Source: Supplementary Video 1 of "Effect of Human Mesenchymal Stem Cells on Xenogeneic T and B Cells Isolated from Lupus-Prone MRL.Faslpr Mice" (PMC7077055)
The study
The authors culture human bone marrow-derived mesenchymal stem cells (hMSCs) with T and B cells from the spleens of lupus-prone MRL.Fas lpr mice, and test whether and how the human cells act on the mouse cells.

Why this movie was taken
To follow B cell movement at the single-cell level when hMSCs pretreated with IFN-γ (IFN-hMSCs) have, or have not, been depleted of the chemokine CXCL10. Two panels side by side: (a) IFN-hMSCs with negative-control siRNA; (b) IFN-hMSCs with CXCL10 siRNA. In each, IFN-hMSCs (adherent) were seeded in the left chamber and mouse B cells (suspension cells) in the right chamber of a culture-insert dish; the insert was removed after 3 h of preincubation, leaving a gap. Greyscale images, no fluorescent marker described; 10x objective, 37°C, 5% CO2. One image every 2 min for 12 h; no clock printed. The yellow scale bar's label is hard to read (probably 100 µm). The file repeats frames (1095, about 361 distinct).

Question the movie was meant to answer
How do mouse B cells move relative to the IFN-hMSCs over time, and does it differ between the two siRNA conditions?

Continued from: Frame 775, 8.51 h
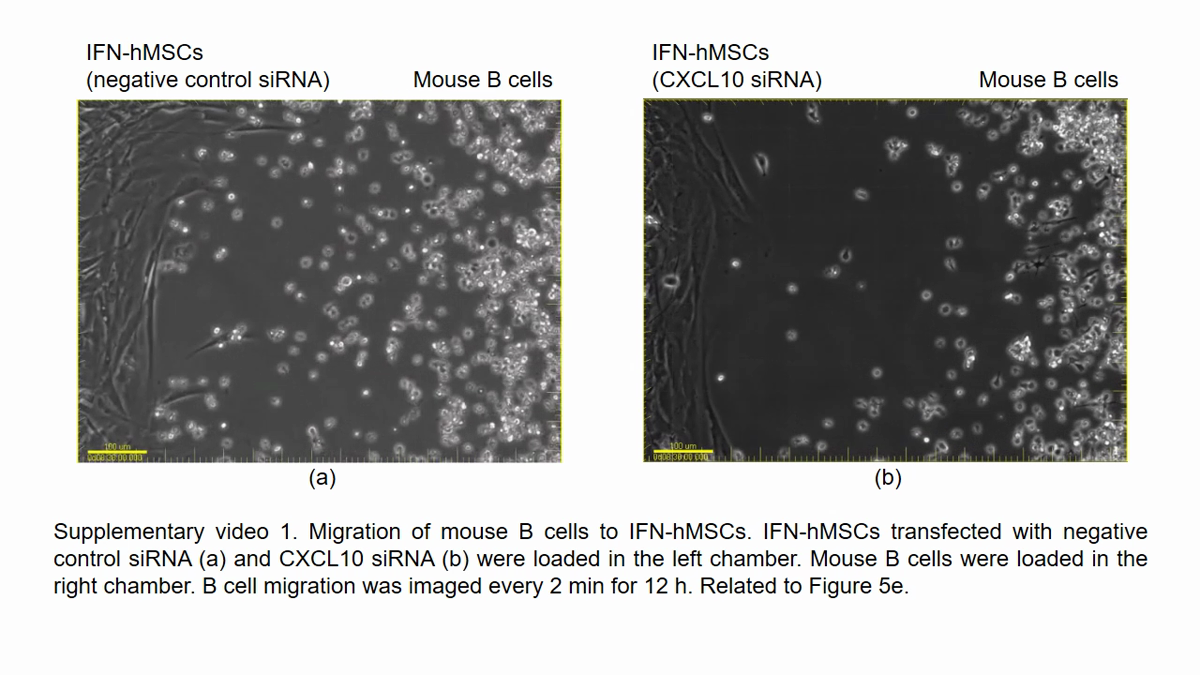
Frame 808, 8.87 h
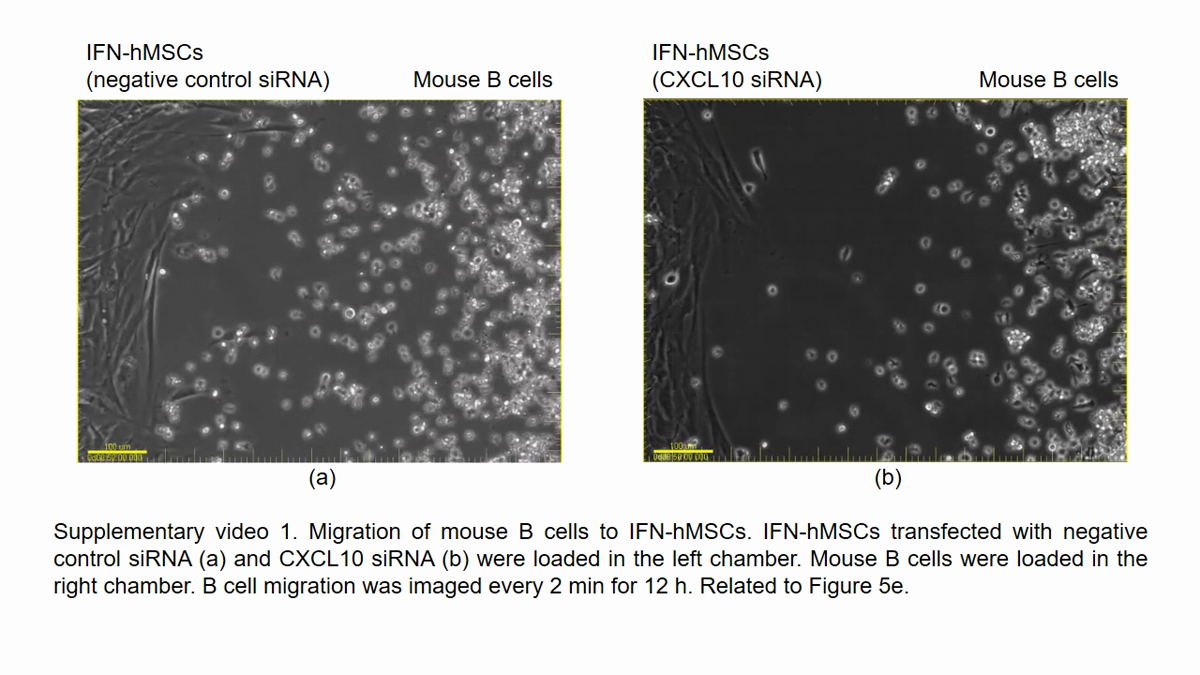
B cells in the control culture are mostly exchanging partners, with little further net advance over these 22 min. Several stay at the upper stromal border and along the process tip, where the bunch changes shape and neighbours without dispersing, as expected if adhesion retains cells that still crawl. A lower mid-gap cluster lasts at least 15 min, so my description of mid-gap contacts breaking within minutes does not fit all of them. The bright rounded cell shifts gradually about 50 µm parallel to the MSC border; it may be carried by neighbours, but this steady travel makes "inert" less certain.

Opposite CXCL10-depleted MSCs, a gap cell advances about 35 µm early, then nearly stops, and a few singles occupy the lower gap. Motility persists, with recruitment still sparser. The cell beside the upper MSC border stretches into a spindle with a thin tail. It came in as a round cell from the field edge at about 2 h and never belonged to the stroma, so it is probably a cell of the spleen preparation that has spread, like the elongated cells among the B cells. The rounded MSC stays round and in place, as expected during mitosis.

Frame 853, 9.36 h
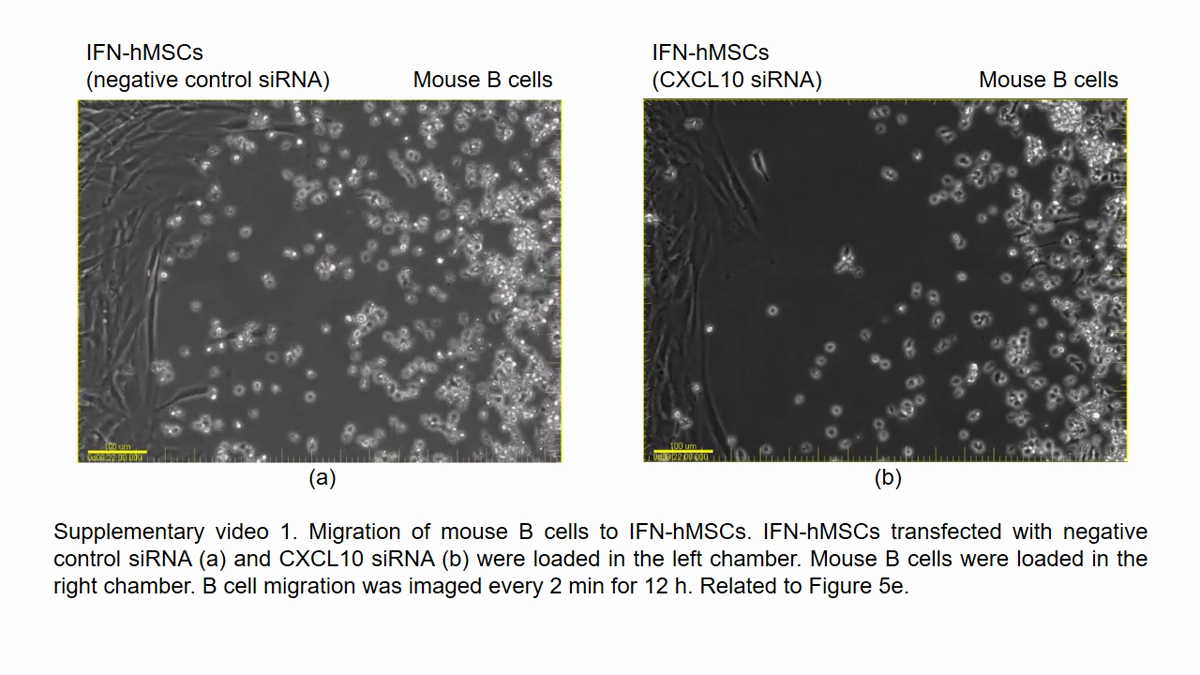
B cells in the control culture keep reaching the stroma while the population behind them regroups. More singles and pairs now lie along the upper MSC border and in the bay beside the lower process, and the bunch at the process tip above it persists. Mid-gap cells gather into compact clusters, one around the bright rounded cell. That cell now stays within about 20 µm, so its earlier drift was probably passive.

Opposite CXCL10-depleted MSCs, the small bright cell at the upper border appears to move onto the stromal layer and travel about 130 µm in half an hour. Contact and crawling over MSCs therefore do not require normal CXCL10 supply. A few more B cells occupy the lower gap, and a mid-gap cell gains partners that probably moved mostly parallel to the border, but recruitment remains sparser than in control.

The rounded MSC divides. At about 9.0 h it becomes two lobes side by side, which separate, darken and spread back into the layer within about 20 min. The stroma is thus healthy enough to complete mitosis after IFN-γ and siRNA treatment.

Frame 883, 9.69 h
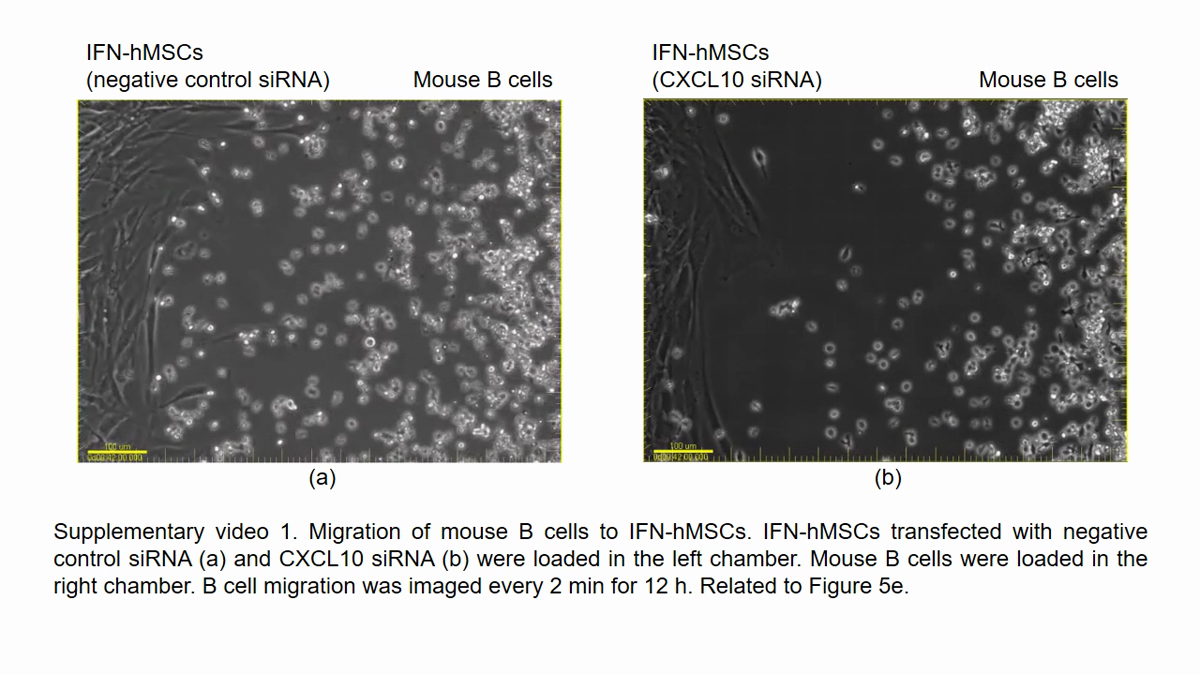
B cells facing the CXCL10-depleted MSCs can still make a fast, directed-looking advance. The mid-gap cluster splits midway through the interval: one cell stays near its starting point, while the rest apparently travel together about 100 µm closer to the stroma, drifting obliquely, and join a single B cell that had hardly moved. Covering that in roughly a quarter-hour (about 8 µm/min) suggests vigorous crawling, though the frames cannot tell which member pulls the group. A few more singles reach the lower gap near the border, yet its upper half stays nearly empty. Depletion therefore still looks like sparser recruitment, not lost motility.

In the control culture, B cells occupy more of the bay beside the MSCs and remain along the process tip, while mid-gap clusters loosen and re-form. The bright rounded cell slides steadily about 40 µm parallel to the border as its cluster breaks up. My statement that it had settled was premature; passive drift still fits, but slow self-propulsion is possible.

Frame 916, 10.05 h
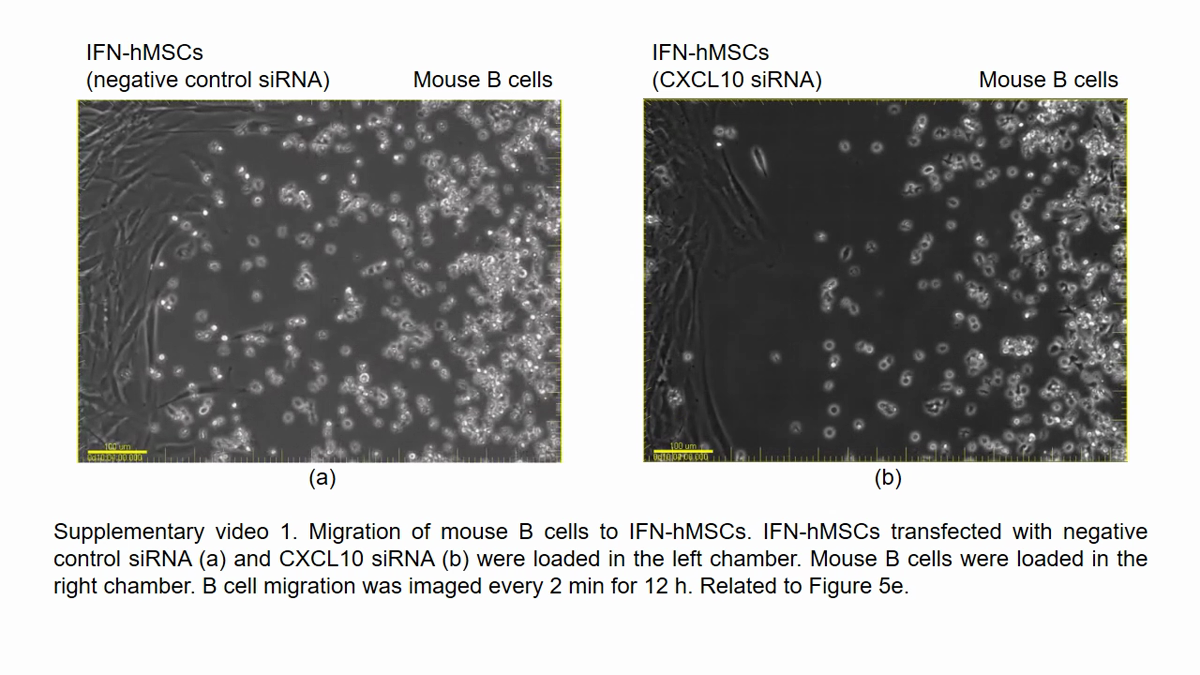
B cells facing the CXCL10-depleted MSCs are moving without a lasting heading. The group that had advanced now reverses: within about 10 min most of it travels roughly 90 µm obliquely, 70-80 µm of that away from the stroma, then stays put and exchanges members. My "directed-looking advance" therefore fits a bout of persistent random crawling better than guidance. Two cells left behind separate, and one then crawls about 65 µm mainly parallel to the border, ending only about 20 µm nearer the MSCs. Several singles stand in a straight file parallel to the border, about 200 µm from it, and hold their places throughout; a mark on the dish may arrest them. A few B cells enter the previously near-empty upper gap and more collect on the upper stroma, while those near the lower border are no longer there. Encounters continue, but are sparse and not always retained.

In the control culture, B cells mostly exchange partners with little net advance. Bright cells stay at the process tip, still fitting adhesion. The bright rounded cell slides another 60 µm parallel to the border, the same heading as before. Because its neighbours keep changing, slow self-propulsion becomes somewhat more plausible, though passive drift remains possible.

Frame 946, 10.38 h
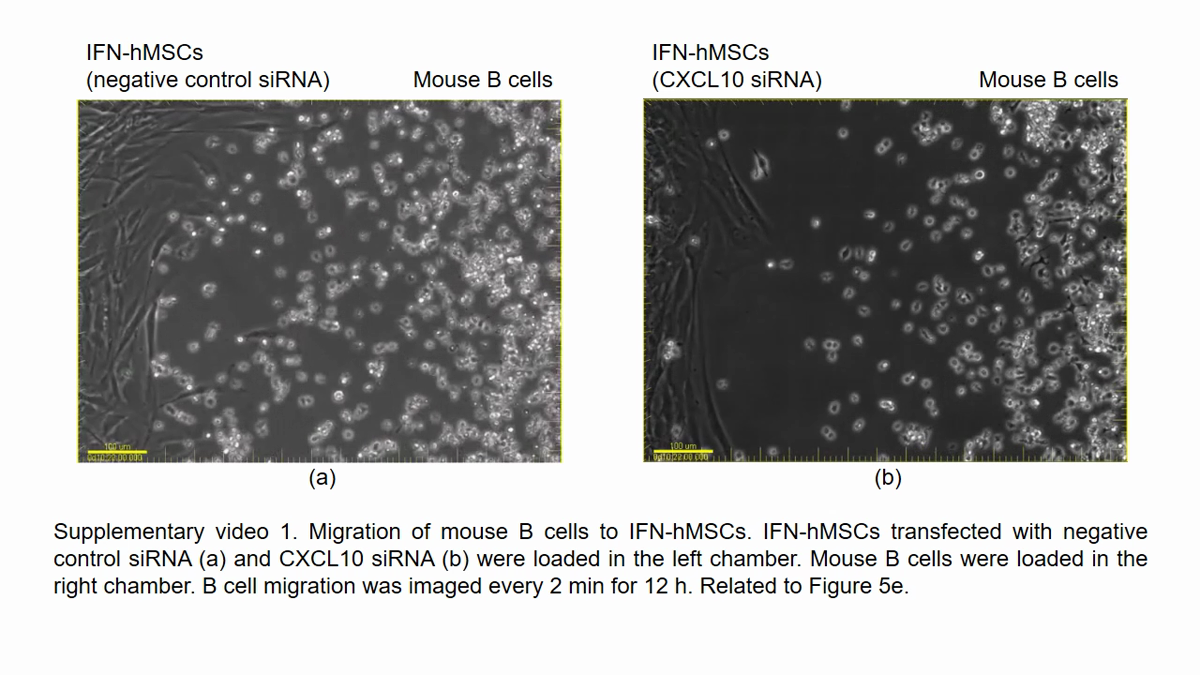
B cells facing the CXCL10-depleted MSCs keep reaching the stroma, but one at a time. One of two isolated cells in the lower gap apparently crawls about 100 µm to the lower MSC border within 20 min, and a pair appears close to the process in mid-field. The loose front behind them also spreads modestly into the middle of the gap. Residual CXCL10, another attractant or random crawling could explain these approaches; depletion still leaves the space beside the stroma sparse. The elongated cell near the upper border shortens and lengthens again without travelling, so it is alive and loosely spread rather than migrating.

In the control culture, B cells mainly mix within a well-filled gap, although its half nearer the stroma still gains some cells. A compact cluster forms beyond the process tip and loosens into a chain within minutes, while bright cells remain along the process, still consistent with adhesion. The bright rounded cell turns from its border-parallel path and moves roughly 40-50 µm obliquely toward the MSCs, slowing late; self-propulsion and carriage by neighbours both remain possible.

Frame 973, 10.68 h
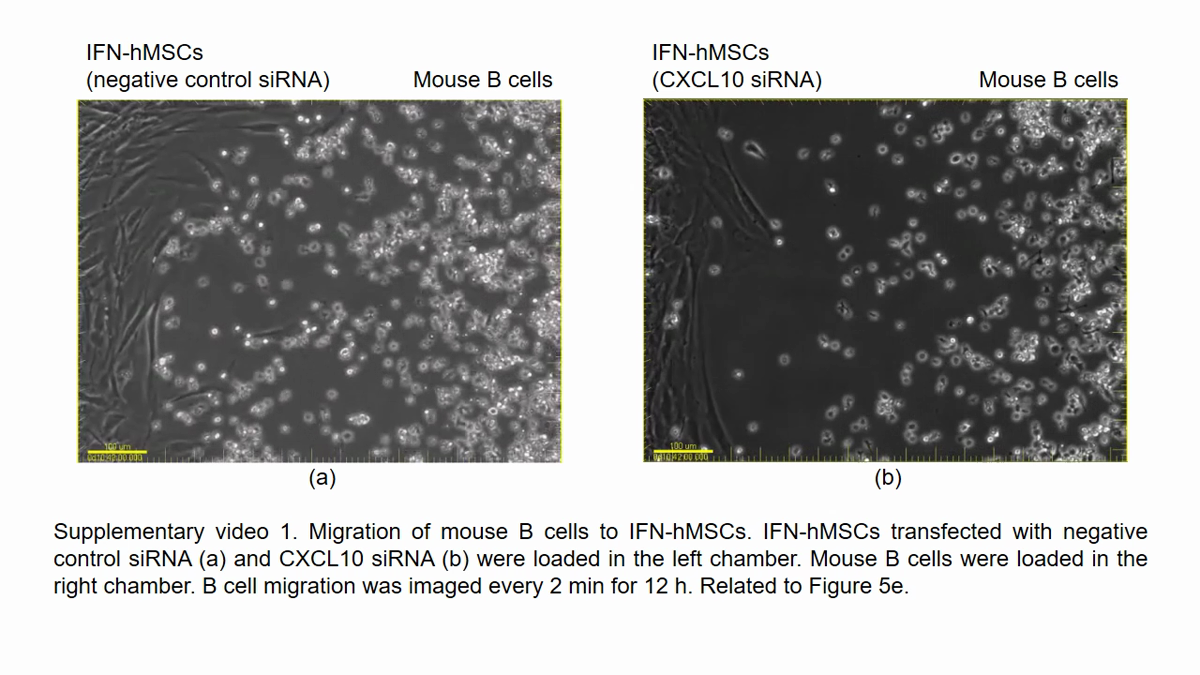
B cells in the control culture are clustering more than advancing. Loose cells in the upper gap, beside the MSC process there, draw into one compact aggregate over about 12 min, while a cluster in the lower gap breaks apart and a chain of cells lines up along the lower process. B cell-to-B cell adhesion and contact with MSC processes probably both hold crawling cells, so position here no longer reports chemotaxis alone. The bright rounded cell apparently moves about 60 µm, mostly parallel to the border again, so its turn toward the MSCs was not sustained.

B cells facing the CXCL10-depleted MSCs keep trickling across. Two now sit at the tip of the mid-field process, one probably from the pair seen nearby, and a few more singles enter the upper and lower gap. They also form compact clusters nearer their own side. Contact and aggregation therefore persist despite CXCL10 siRNA; the clearest remaining difference is how few B cells arrive.

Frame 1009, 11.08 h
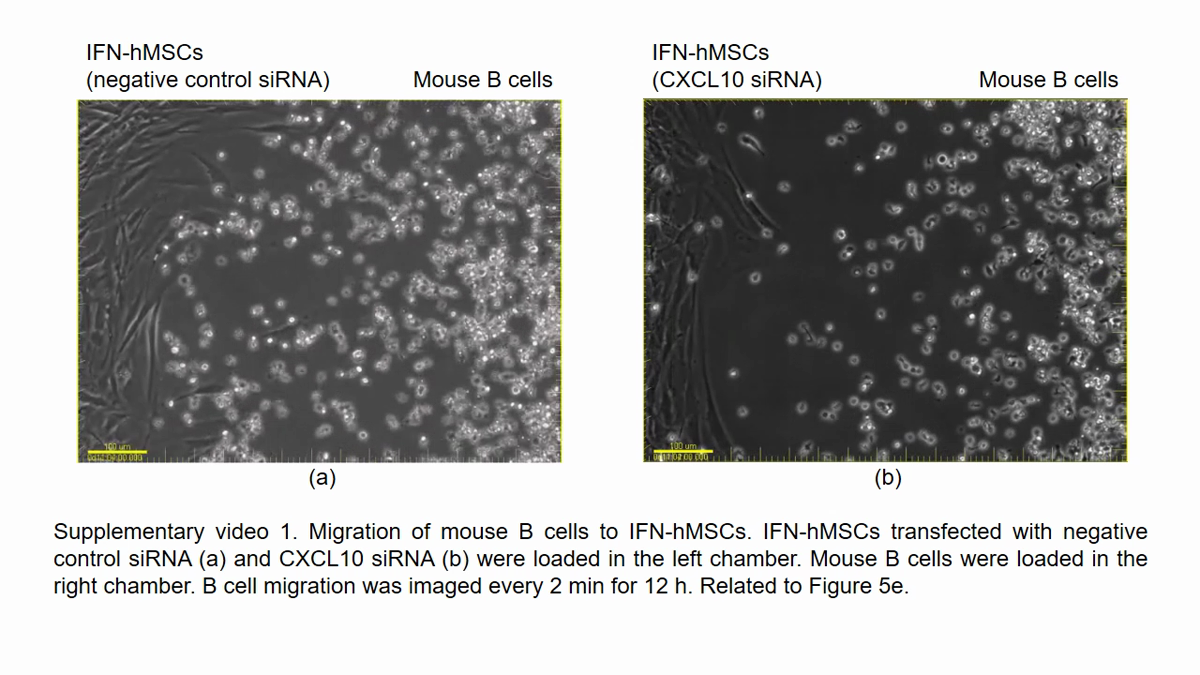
B cells in the control culture are releasing one another again. The compact upper-gap aggregate loosens within about 10 min into singles, pairs and a curved chain, which itself breaks up, while a cluster beside the lower process forms and then opens out. These contacts are therefore reversible, unlike the more lasting association of bright cells with the MSC processes, where adhesion probably holds them. Cells remain dense around both processes but sparse between them, so local contact seems to shape their distribution alongside any CXCL10 gradient. Net advance is small. The bright rounded cell can no longer be followed confidently.

B cells facing the CXCL10-depleted MSCs spread modestly: several more occupy the lower gap, and their mid-gap clusters loosen. The pair at the process tip separates; one cell remains near the tip, while others appear beside or on the nearby stroma, identities uncertain. Encounters continue, but the strip beside the lower stroma stays nearly empty, still consistent with weaker recruitment.

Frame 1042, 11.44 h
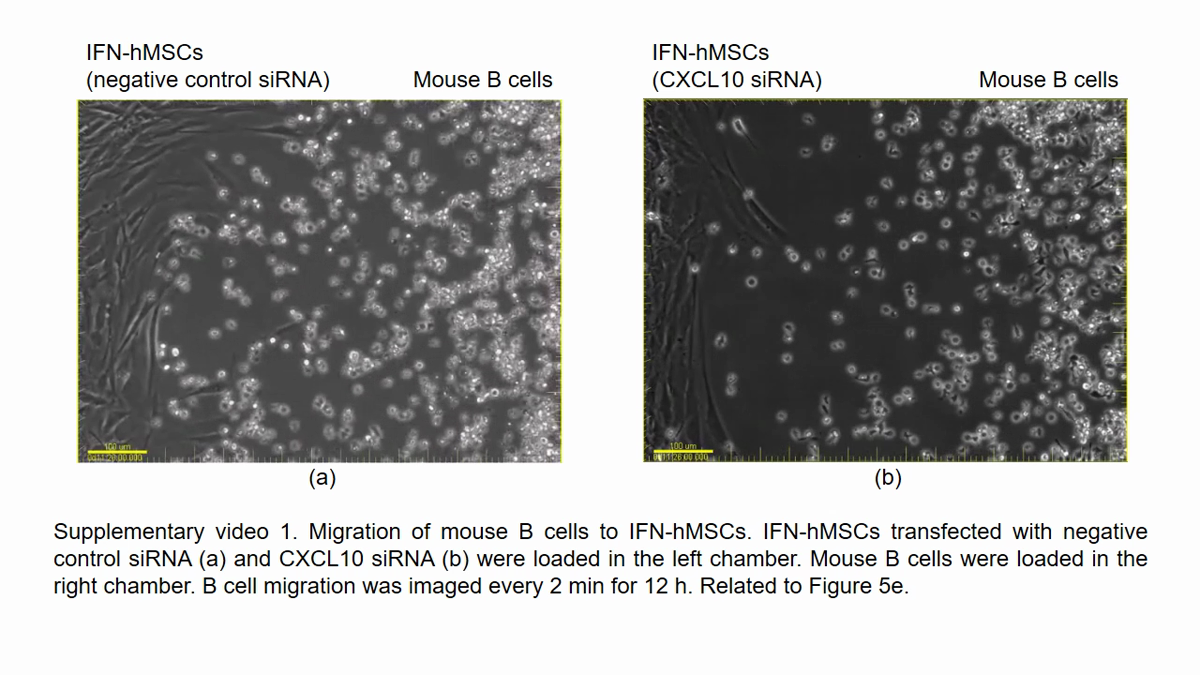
B cells in the control culture are filling the bay that had stayed sparse between the two MSC processes. Singles and small groups now occupy it, so local contact with the processes does not fully set where cells collect. Behind them, the broad packed mass opens into branching strands, while a loose cluster in the lower gap lengthens into a chain. This fits crawling cells that make and break contacts, with little shared advance. Several very bright, compact cells gather beside the lower stroma and remain over the last minutes; they may be adhering, or rounded and dying.

B cells facing the CXCL10-depleted MSCs still arrive sparsely. The single cell near the lower border is now a pair, probably joined by another, and a few singles sit around the mid-field process tip. The larger groups stay farther back. The elongated cell near the upper border shifts roughly 30 µm, mostly late, trailing a thin tail, so it can crawl as well as change shape.

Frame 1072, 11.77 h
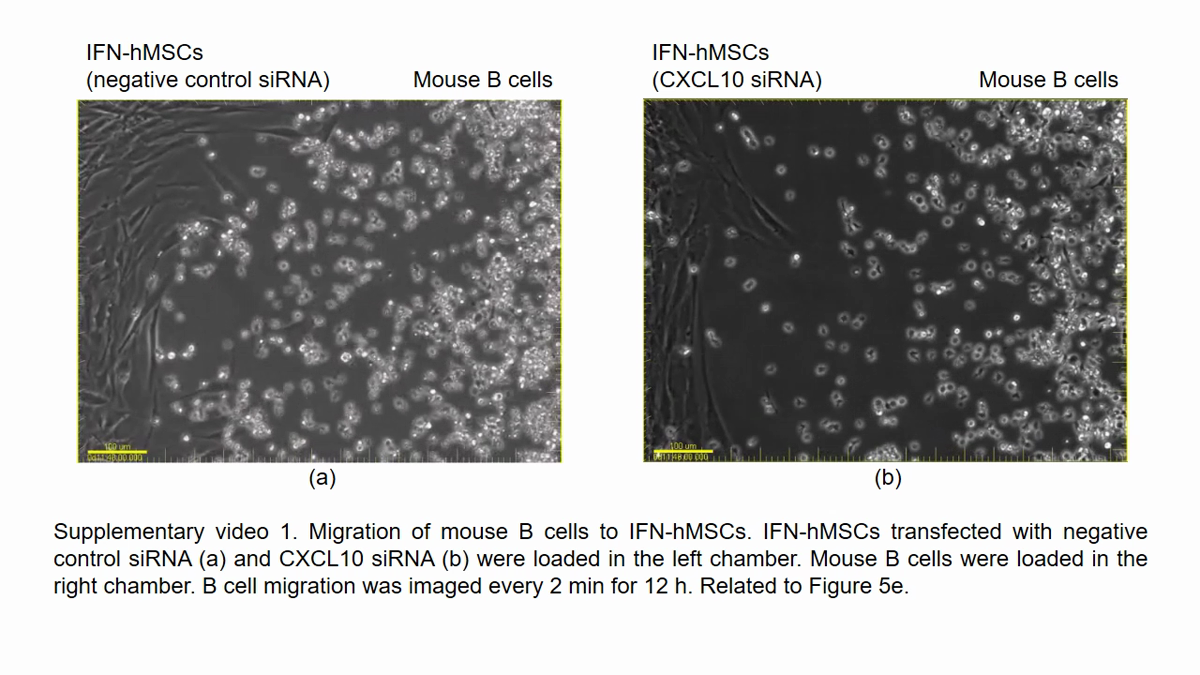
B cells in the control culture are drawing back out of the lower bay between the MSC processes, while the bunch at the upper process tip grows. The bay's filling, which I reported last time, was therefore transient, and process contacts may shape where cells collect more than that note allowed. Some cells could have joined the bunch, but identities are uncertain. Behind them, packed strands merge into a broader mass and then loosen, again fitting reversible B cell adhesion without collective advance. Compact bright cells remain beside the lower stroma, though they shift slightly, so adherent and dying cells remain equally possible.

Opposite CXCL10-depleted MSCs, the pair near the lower border is gone from its place; one member probably moved about 80 µm obliquely to the stromal edge. A few singles spread nearer the upper process, and others form short chains farther back. Near the end of the 12 h, B cells still crawl and touch these MSCs but populate the gap much less densely, consistent with reduced recruitment, although the control's denser starting front remains a confounder.

